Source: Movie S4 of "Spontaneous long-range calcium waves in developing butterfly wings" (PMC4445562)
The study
The authors image calcium in the living hindwing of early pupae of the blue pansy butterfly, Junonia orithya, to ask whether calcium signals could take part in the development of wing scales and colour patterns. Soon after pupation the forewing is folded back, the exposed hindwing is loaded with a calcium-sensitive dye for about an hour, washed, laid on a cover glass and filmed with a confocal microscope.

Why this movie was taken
It is a representative recording from the basal region of the hindwing, with no damage or drug injection described, chosen for quantitative analysis. The dye is Fluo-4 AM or Fluo-8 AM (which one is not stated for this movie). Its fluorescence rises with intracellular calcium and is shown in pseudocolour, from dark blue (low) to red (high). There is one panel. The paper gives an imaging interval of 10 s; the printed clock runs from 0:00:00 to 0:07:20. Scale bar 100 µm.

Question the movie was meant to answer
How does the calcium signal behave across this field of wing tissue over time, if it changes at all?

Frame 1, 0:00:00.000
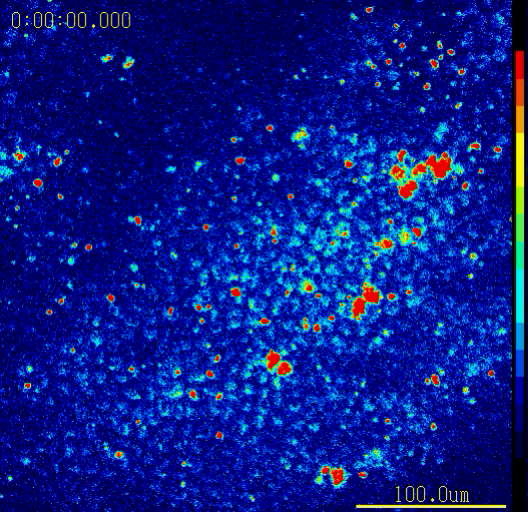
The tissue is the living hindwing of a newly formed pupa, an epithelial sheet that will later make scales. At this early stage in butterflies, the sheet is generally a fairly uniform monolayer, with scale and socket cells still to be specified or differentiated. Such cells normally hold cytosolic calcium near 100 nM by pumping it into the ER or out of the cell. Signals such as IP3 can open stores briefly, and gap junctions can pass the signal to neighbours. The recording asks whether undamaged, undrugged tissue makes such signals by itself, and whether they stay within cells or spread.

At the start, most of the epithelium gives low Fluo signal, with a faint mottling at roughly cell scale that is stronger through the middle of the field. Against this, many isolated spots a few micrometres across read high, and a few clusters, about 10 to 30 µm across, saturate the scale, so several adjoining cells may be elevated together. No front or ordered pattern is evident. One frame cannot separate active signalling from steadily bright cells or debris, and because the dye is not ratiometric, uneven loading or focus could also produce these differences. Signals that rise and fall would point to calcium activity.

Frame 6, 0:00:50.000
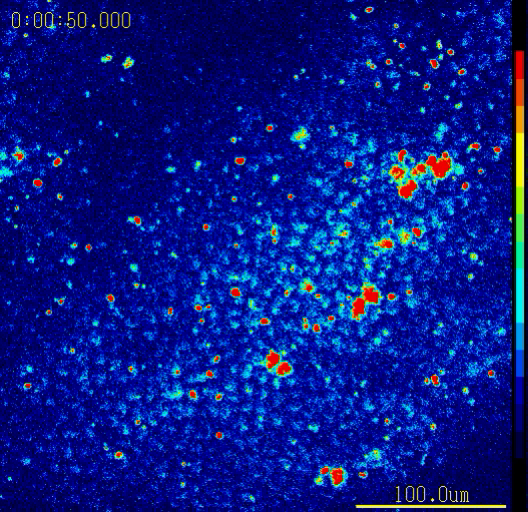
The epithelium stays at rest through these 50 seconds: no cell or group of cells shows a clear calcium transient, and no signal passes between neighbours. The high-reading spots and the larger clusters keep their places, outlines and levels, while the faint cell-scale mottling varies only by about as much as noise, with at most a slight dimming that bleaching or focus could explain.

This persistence rules out brief flashes as the cause of the bright clusters, but not a long calcium signal. In cultured Drosophila wing discs, cells recruited into slow store-release waves stay elevated for about six minutes (PMC4980486), so 50 seconds is too short to tell such cells from permanently bright material. Steady signal would also suit damaged or dying cells with lasting high calcium, dye trapped in compartments, or debris. The clusters sit at the top of the scale, where further rises would be hidden, and flashes shorter than 10 s could be missed.

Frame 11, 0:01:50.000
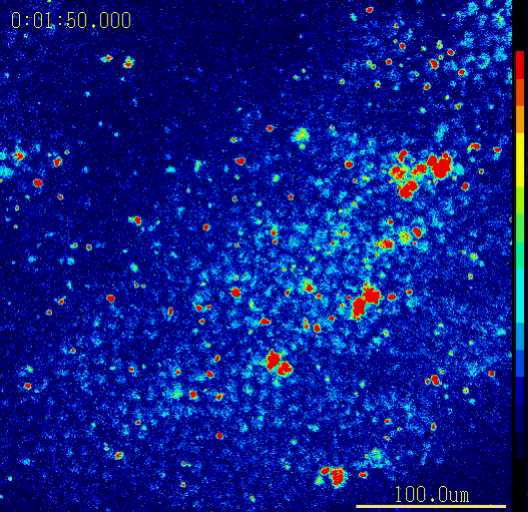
A group of neighbouring epithelial cells is now raising its calcium together, the first change in this recording that looks like signalling. At one corner of the field, beyond the largest bright cluster, tissue that was near baseline reaches low-to-middle Fluo levels in cell-sized patches over several tens of micrometres. Most of the rise comes between 1:30 and 1:50, with at most a faint hint before. The sharp spots among these cells and the rest of the sheet hardly change, which argues against a focus shift or general drift.

The rise is strongest at the field edge and fades inward, so it may have begun outside the view and be spreading in, though one step cannot establish direction. The cells are probably releasing stored calcium, coordinated through gap junctions or a secreted signal such as ATP; entry from outside the cells is also possible. The saturated clusters show no sign of starting it. An advancing edge followed by recovery behind it would indicate a wave.

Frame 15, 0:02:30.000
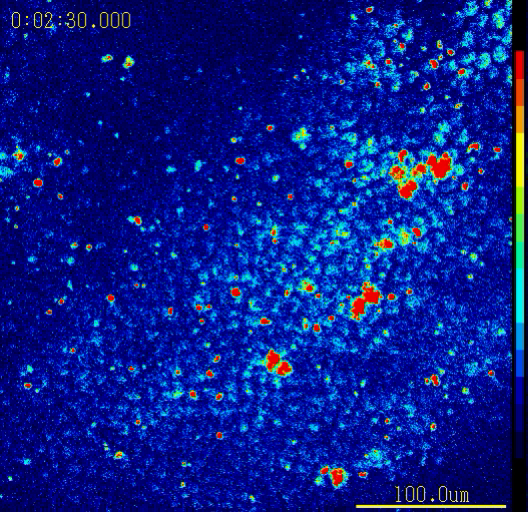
The calcium rise is now spreading through the epithelium. Cells in the corner stay elevated and brighten further. By 2:00 to 2:10 the rise has extended sideways among the sharp spots and faintly through the dim band inward of the corner, and by 2:20 to 2:30 cell-sized patches are also brightening beside and just beyond the largest cluster, toward the middle of the sheet. This order gives an advancing front moving inward at about 1.5 µm/s. The band responds in its turn but weakly, perhaps because it is poorly loaded or slightly out of focus, so the signal seems to pass through it rather than jump over it.

Pupal epithelial cells of this species average about 9 µm across (PMC4481267), so the front takes roughly six seconds per cell. That suits each cell releasing calcium after a delay, probably as IP3 or calcium crosses gap junctions; a secreted signal such as ATP remains possible. The corner cells have not recovered after at least 40 s, suggesting that release or entry still matches pumping. The saturated cluster keeps its outline as the rise reaches its surroundings, so it does not look like the source. The far side of the sheet remains at rest.

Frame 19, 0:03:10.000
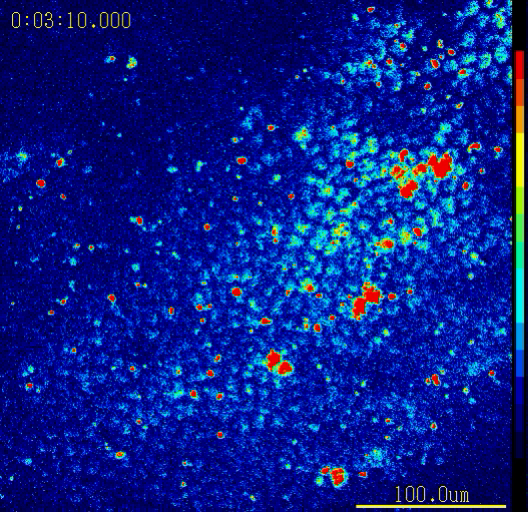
The epithelium is carrying the calcium rise further into the sheet, and cells it has already reached stay high. Between 2:40 and 3:10 cells beside the largest cluster brighten, then cells tens of micrometres beyond it toward the middle. By 3:00 to 3:10 a faint new patch appears farther out. This advance keeps the pace of about 1.5 µm/s and strengthens the case for a slow wave, although the band nearer the corner remains only weakly raised.

The responding cells stand out as separate patches with dimmer gaps, suggesting that each releases calcium to its own extent, probably because stores, receptors or dye loading differ. Slow relay through gap junctions remains plausible. The corner cells are still elevated after about 80 s, so this is a broad, sustained rise rather than a narrow pulse; continued release or entry probably balances pumping.

The lower half remains near rest. At the far edge, a bright spot fades in a single step as nearby tissue shifts by about 2 µm, so focus or movement could explain it.

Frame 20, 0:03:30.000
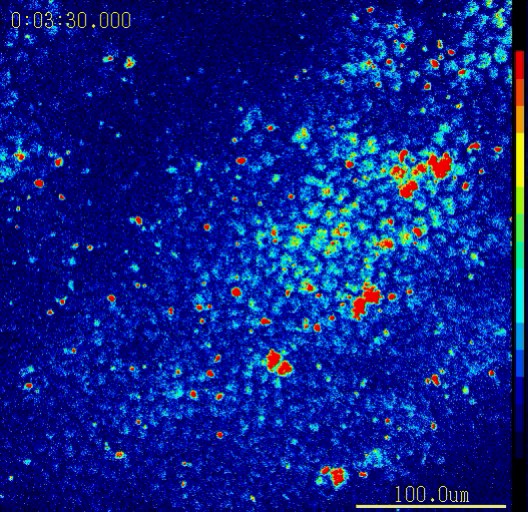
The epithelium is relaying the calcium rise farther into the middle of the sheet. Cells some 30 µm beyond those already responding have brightened, and the patches between them are filling in toward the second saturated cluster. This keeps the advance near 1.5 µm/s without obvious fading, which suits a relay in which each cell renews the signal, probably by releasing its own stores, better than simple diffusion from a distant source, which should weaken and slow. Cells behind the leading edge, including those in the corner after about 100 s, show no clear recovery, so the elevated zone is widening.

At the opposite edge, faint cell-sized patches have also appeared. Sharp spots there are returning from the jump at 3:10, and their own brightening is only recovery from it. The patches, however, now read higher than at 3:00, before the tissue moved, while the spots read no higher than they did then. A calcium rise in these cells is therefore likelier than movement into focus, although one frame is little to judge by. The lower sheet stays near rest.

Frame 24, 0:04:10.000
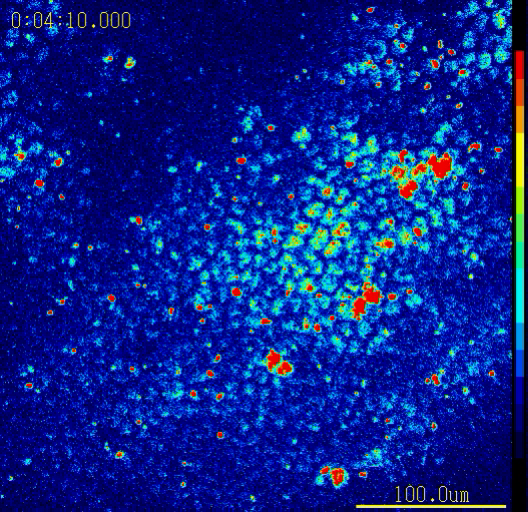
The epithelium relays the calcium rise another 60 µm or so across the middle of the sheet, turning a zone that was only faintly mottled into distinct responding cells. The edge advances through successive 10 s steps, still at about 1.5 µm/s, and cells around and just beyond the second saturated cluster have also joined. Spread on two sides without slowing again favours cell-to-cell renewal of the signal, probably by store release. The middle cells are still climbing, but the first responders in the corner have slipped by about a sixth of their rise, so pumping has begun to gain slightly on release or entry there. The wave is therefore broad, with only a shallow trailing decline.

At the opposite edge, more cell-sized patches rise steadily to low-to-middle levels. At 3:50 the sharp spots beside them lie back where they were before the tissue moved, yet the patches stay well above rest, so these cells are raising calcium. A quiet band still separates them from the responding middle, but their timing is what the main front would give if it extended that far. The same wave may have crossed or bypassed a poorly loaded strip, possibly over a developing vein. The lower sheet stays near rest.

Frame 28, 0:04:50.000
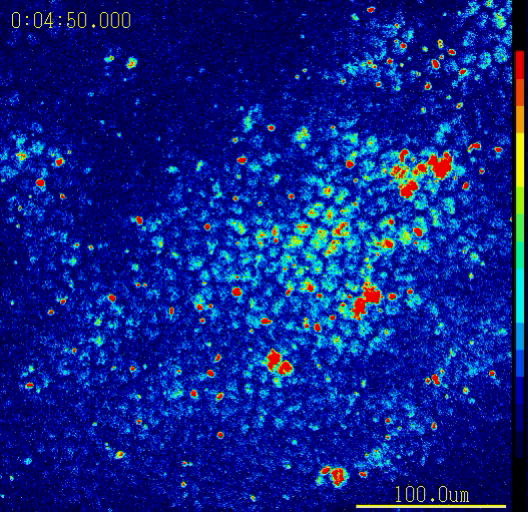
The epithelium now holds its broadest calcium rise, while the leading edge moves on toward the opposite side of the sheet. Faint cell-sized patches emerge some 60 µm beyond the strongly responding cells, mainly by 4:30 to 4:50. That keeps the pace of about 1.5 µm/s, though the response is becoming weaker and patchy. Nearby sharp spots barely move, so these cells are probably joining the relay. Their low response may reflect the start of their release, smaller stores or weaker dye loading.

Behind the edge, the middle cells sit at their peak and have only just begun to dim. Cells around the largest cluster have lost about a fifth of their rise by 4:50, and the corner cells about a third after three minutes. Clearance, probably by pumping into the ER and out of the cell, is thus slowly overtaking release or entry in the tissue reached first.

At the opposite edge, calcium keeps climbing up to 4:40. The uppermost patches then dim abruptly at 4:50 as spots there shift inward by about 1 µm, which movement explains; the patches below them dip only slightly.

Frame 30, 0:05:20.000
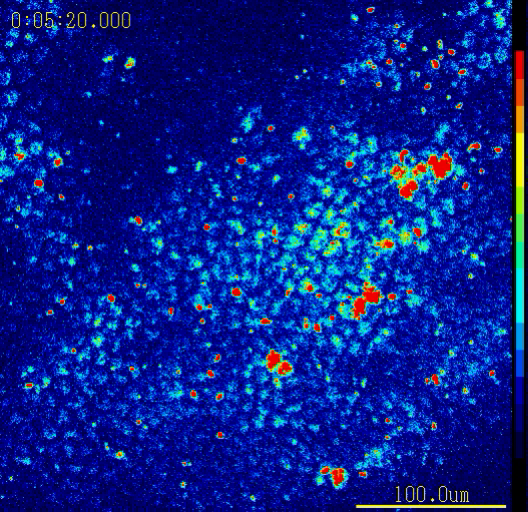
The epithelium is recovering behind the wave while its leading edge still recruits cells. In just 30 s cells around the largest cluster and in the middle have lost a further third of their rise, leaving about half, and the corner cells retain about 40%. Sheet that never joined the wave hardly changes over the same 30 s, so calcium clearance is likelier than focus or bleaching. Pumping into the ER or out of the cell now clearly exceeds release, perhaps as stores empty or release channels inactivate. The corner was reached about a minute and a half before the middle, yet both are near half recovery now, so the fall is more nearly simultaneous than the rise.

Ahead, cells toward the opposite side are at their highest, and those in the adjoining lower sheet, until now near rest, rise to low levels by 5:20, with no sharp boundary.

Along the opposite edge, ring-like cells hold their raised calcium. The sharp spots among them lie back in their resting positions, so these cells are not simply moving into focus, and they are not recovering with the rest of the sheet.

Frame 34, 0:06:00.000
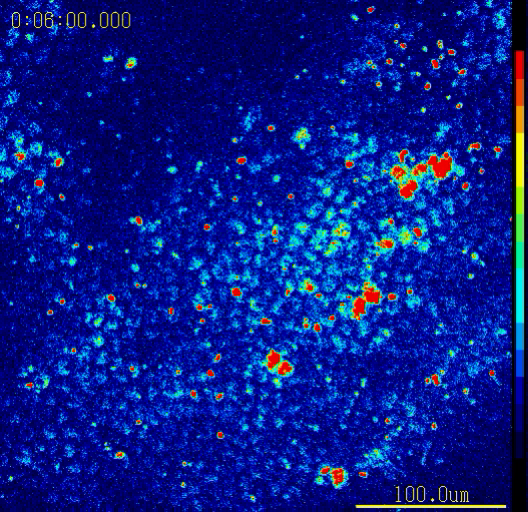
The epithelium is now mainly recovering: calcium is falling across most of the responding sheet, and the last recruits, in the lower sheet near the opposite edge, finish rising by about 5:40. By 6:00 the corner cells and those around the largest cluster keep under a fifth of their rise, the middle about a third. Cells farther along the path, reached up to two minutes after the corner, pass half recovery within about half a minute of it. The corner therefore stayed above half for just over three minutes and later cells for only one and a half to two, so recovery does not follow the front at a fixed delay.

Pumps probably now outpace release or entry across this group. Late cells may have released less calcium, or a shared drive such as IP3 or extracellular ATP may be waning, which could also explain why the relay faded. Tissue outside the wave stays steady over these 40 s, which supports clearance over bleaching, though a slight focus change could still contribute.

Cells at the opposite edge are the exception: they remain near their peak, as if released from that shared timing.

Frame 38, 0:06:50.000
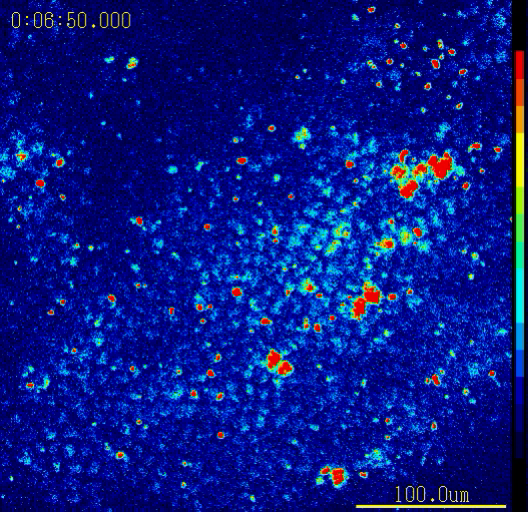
The epithelium keeps clearing its calcium slowly, and no cell is newly recruited. The middle cells fall from about a third to a tenth of their rise across these 50 seconds, the corner and the cells around the largest cluster are back at their starting level, and the later responders keep a fifth to a half. Sheet that never joined the wave dims far less, so bleaching or a field-wide focus change is an unlikely sole cause.

Most recruited cells rose within about a minute, yet recovery has taken more than two. Slow clearance is not unusual for such waves: in Drosophila wing discs, cells in slow intercellular waves stay elevated for about six minutes (PMC4980486). The tail probably reflects waning release or entry that still offsets part of the pumping; buffering by the dye could also slow it. No second wave enters from the corner, which might mean that stores or release channels have not reset, or simply that the trigger has not returned.

At the opposite edge, the cells now begin to recover, falling gradually to about 70% of their rise by 6:50. Only the uppermost patches drop abruptly, as spots there again shift inward by about 1 µm, and that step is movement.

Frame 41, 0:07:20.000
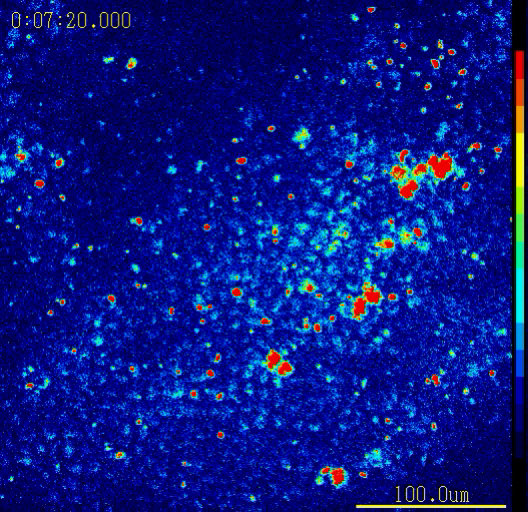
The epithelium ends the recording close to rest. The middle cells lose most of their last small excess over these 30 seconds, the corner and the cells around the largest cluster are at or just below their starting level, and no new cell group joins and no second wave enters. Recovery over more than two minutes fits clearance only slightly outpacing residual release or entry, though dye buffering could contribute.

The cells at the opposite edge are still recovering and keep a little over half of their rise. The patches near the upper corner reappear as spots there move outward again by just over 1 µm, which is movement laid over that slow calcium fall.

Overall, this undrugged sheet rested for about 90 s, then carried one slow wave at about 1.6 µm/s inward from the corner, including, after a quiet band, the cells at the opposite edge, before a long decay. That shows coordinated calcium signalling over some 300 µm. The gently curved front suggests that the origin lies outside the view. The movie cannot distinguish gap-junction relay from a secreted signal, exclude a preparation-related trigger, or show any effect on scales or colour pattern.

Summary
The early pupal hindwing epithelium behaves as a communicating sheet: its cells rest at low cytosolic calcium, and an elevation can pass across many neighbours. For about 90 s it was quiet. Between 1:30 and 1:50 cells in one corner raised their calcium, and the rise then spread inward at about 1.6 µm/s, reaching cells beyond the largest cluster by 3:10 and filling the middle by 4:10. Cells at the opposite edge, beyond a quiet band, rose from about 3:30, when the same front would be expected there. The last recruits, in the adjoining lower sheet, responded weakly by about 5:40. The corner cells peaked near 3:10 and then declined slowly; from about 4:50 most of the sheet recovered almost together and was close to rest by 7:20, while the opposite edge still kept over half of its rise.

Spread without clear slowing suggests that each cell renews the signal, probably by releasing stored calcium after a delay as a messenger crosses gap junctions or a secreted signal arrives. Slow recovery suggests that pumping only gradually overtook release or entry. The saturated clusters kept their outlines and did not appear to start the wave, although clipping would hide changes within them.

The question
The calcium signal changes over time as a single, slow, broad wave that crosses much of the sheet and then decays. The movie answers this clearly: 0:00 and 0:50 show rest, 1:50 and 2:30 the corner rise, 3:10 to 4:10 the advance, 4:50 and 5:20 the furthest recruitment with recovery behind, and 6:00 to 7:20 the decay. It answers partly for origin, which probably lies outside the view, and for the opposite edge, where calcium clearly rose but the path across the quiet band is not seen. It does not show whether such waves recur, what triggers them, or whether they influence scales or colour pattern.

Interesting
1. The wave travels at about 1.6 µm/s, or roughly six seconds per 9 µm cell (cell size from PMC4481267). Drosophila wing discs carry both slower waves, near 0.4 µm/s with cells elevated for about six minutes (PMC4980486), and faster ones, 15 to 18 µm/s (PMC5317010). Both have been linked to IP3 receptors and gap junctions, so speed alone does not identify the relay. I am fairly sure of the speed, unsure of the cause. The slow disc waves respond to mechanical stress, so handling could matter here. Gap-junction blockers, apyrase, store depletion and gentle stretching could separate these.

2. Recovery was much more synchronous than arrival. Cells reached over about two minutes passed half recovery within about 40 s of each other, so elevations lasted just over three minutes in the corner but only about one and a half among late cells. A shared, waning drive fits this better than a timer in each cell. Confidence is moderate, since focus and loading vary. Ratiometric imaging and local IP3 uncaging would test it.

3. The opposite-edge cells rose on the main front's schedule, across a band that gave almost no signal, yet recovered one to two minutes later than the sheet. The band may overlie a vein or be poorly loaded, and the cells beyond it may belong to a compartment with its own clearance. Confidence is good that calcium rose there, low for the explanation. Imaging z-stacks with membrane labels, and blocking gap junctions across the band, would help.

